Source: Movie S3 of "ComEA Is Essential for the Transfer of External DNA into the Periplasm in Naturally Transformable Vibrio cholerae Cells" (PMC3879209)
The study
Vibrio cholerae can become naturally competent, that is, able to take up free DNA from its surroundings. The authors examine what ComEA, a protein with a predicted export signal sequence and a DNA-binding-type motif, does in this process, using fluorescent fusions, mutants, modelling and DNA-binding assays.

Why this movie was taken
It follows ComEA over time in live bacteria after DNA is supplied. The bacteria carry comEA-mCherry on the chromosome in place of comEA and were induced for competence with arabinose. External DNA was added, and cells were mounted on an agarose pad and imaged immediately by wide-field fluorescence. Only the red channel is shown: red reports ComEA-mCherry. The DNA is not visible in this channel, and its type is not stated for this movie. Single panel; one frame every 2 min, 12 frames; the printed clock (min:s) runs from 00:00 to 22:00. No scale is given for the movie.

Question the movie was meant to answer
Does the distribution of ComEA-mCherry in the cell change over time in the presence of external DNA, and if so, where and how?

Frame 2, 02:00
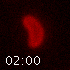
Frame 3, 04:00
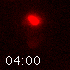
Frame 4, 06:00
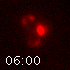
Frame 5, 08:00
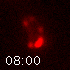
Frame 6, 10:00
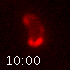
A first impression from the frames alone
Vacated sites stay marked and the next site is faintly marked in advance, suggesting hand-off between fixed DNA-holding sites. Seen: the dominant focus is near one pole at 04:00, on the convex flank at 06:00 and at the other pole's shoulder at 08:00. At 06:00 a faint patch remains near the 04:00 site, and another already lies at the shoulder that becomes the 08:00 focus. At 08:00 a patch remains where the 06:00 focus was. A single drifting complex would not obviously leave marks behind and ahead of itself. Inference: ComEA may redistribute between several stationary sites, such as separate DNA segments or one long DNA stretched along the envelope, with the densest ComEA cluster shifting along it. A travelling complex that sheds material, or collapse and regathering between frames, also fits. No advance mark is visible at mid-flank at 04:00, so the pattern is incomplete.

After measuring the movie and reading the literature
DNA-binding protein lingers at several cell-edge spots
In one cholera bacterium taking up DNA, the DNA-binding protein ComEA first piled up in one bright spot and then sat at four or five spots around the cell edge that mostly stayed put for about four minutes while the brightest spot changed position; the images do not show that one spot predicts or feeds the next.

ComEA is a mobile periplasmic protein that gathers on incoming DNA. In this one cell nearly all of it collapses near a pole at 04:00. The first reader saw that when the brightest focus then appears on the flank and at the other pole, faint patches remain behind and one lies ahead.

What cannot be tested comes first: DNA is not imaged, no focus is photoconverted or bleached, and the multi-spot phase is sampled only every 2 min. Nothing here can show protein or DNA passing between sites.

The patches are real. At 06:00 three satellites stand 97-131 above background with noise near 9; at 08:00 the former flank focus still reads 105, six times the level at equal distance from the new focus. Most hold place: 4 of 4 maxima match from 06:00 to 08:00 and 4 of 5 to 10:00, but 2 of 5 to 12:00. A stricter perimeter test supports only the first of these. Neither test links the 04:00 focus to the 06:00 pattern.

The stronger story is not supported. A mark ahead is present for 1 of 2 moves and is not the brightest satellite. In the ΔcomEC movie both events have a multi-spot phase with a moving maximum, but only 2 of 3 to 2 of 5 spots hold place per frame pair, and the one advance mark lies where the uniform cell was already brightest. I also asked whether spots recur at the same places, as a mutant that clusters without DNA might suggest. They do not beat random positions in 11 comparisons, and uniform cells without DNA show no such spots.

My reading, about 58%: a shared ComEA pool sits on DNA lodged at several slowly moving places, and the dominant cluster changes among them. The 3-s movie allows this, since gathering takes about 6 s. Shedding of subclusters, as the authors put it, is the main rival and overlaps with it.

The paper prints these frames in Fig 6B with a heat map and reports one focus, then subclusters that spread; it does not comment on spots standing still or the maximum jumping. The nearest other work, in gonococci, already has several stable ComE foci and barely moving DNA foci in one periplasm. What remains new is the change of dominance among mostly stationary spots, in one wild-type cell. The 2014 mBio follow-up could not be read.

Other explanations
1. The first focus sheds subclusters that spread (the paper's wording), about 27%. For: one accumulation precedes many in 3 of 3 events; moving maxima in S4. Against: in S3 most spots hold place for about 4 min. If DNA with ComEA is what is shed and then lodges, this merges with the best explanation.
2. Spots are set by the envelope, not by DNA, about 6%. For: ComEA N43I/N45A clusters at the periphery without added DNA (Fig S7B); in S4 two lower spots look alike before and in both events by eye. Against: the direct test failed; spot positions in S4 event 1 and event 2 match no better than random in 0 of 6 comparisons at p < 0.05 (p 0.09-0.48), and S3 against S4 in 0 of 5 (p 0.23-0.82). Fig S7B is an aggregating mutant; uniform wild-type cells show no such spots in Fig S3.
3. Independent DNA molecules imported at different places and times, about 7%. Against: nearly the whole pool is at one pole first; foci that arise separately in gonococci are stable.
4. Artefact (halo, clipping, drift), under 2%: ring controls and noise do not explain patches; the cell moves 1-2 px.

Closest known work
Nearest besides the source: PMC3999279 (gonococcus, opened in passages). Same: ComE-mCherry collapses into a focus as the rest of the cell dims; a second stable focus forms; monococci have multiple stable foci; 10-kb DNA foci show little mobility over 30 min. Differs: in the passages read, foci persist or are added and DNA foci later go to septa; no dimming of one as another becomes dominant is described.
PMC3879209 (source, opened in passages): same frames, subclusters that separate and spread.
PMC8262900 (B. subtilis, opened in passages): DNA proposed to be stretched across ComEA and ComEC clusters; ComEA barely redistributes.
PMC13168374 (Geobacillus ComEA in vitro, opened in passages): condensation, then decondensation with more ComEA; a possible cause of one blob becoming many, but the oligomerising domain is reported absent from Gram-negatives (PMC9747964, abstract only).
Seitz and Blokesch mBio 2014 (PMC4147865), likely follow-up: not in the collection, unchecked. (A check tried a wrong id.)
Left as new: that most spots hold place for minutes while the brightest one changes, in one wild-type cell.

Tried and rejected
Reuse of the same envelope sites in two events or two cells: looked suggestive by eye, failed against random positions in 0 of 11 comparisons. Prediction of the next site by an advance mark: 1 of 2 moves, not the brightest satellite, and in S4 confounded by pre-existing brightness. Foci avoiding the concave side: concave/convex 0.24 and 0.68 in S3, but 1.12 in S4 at 26:00. Halo, noise and drift as causes of the patches. Free registration was biased by the bright focus (false shifts up to 6 px) and its kymograph dropped. In a check some fitted shifts sit at the 4-px limit, so its p values are approximate.

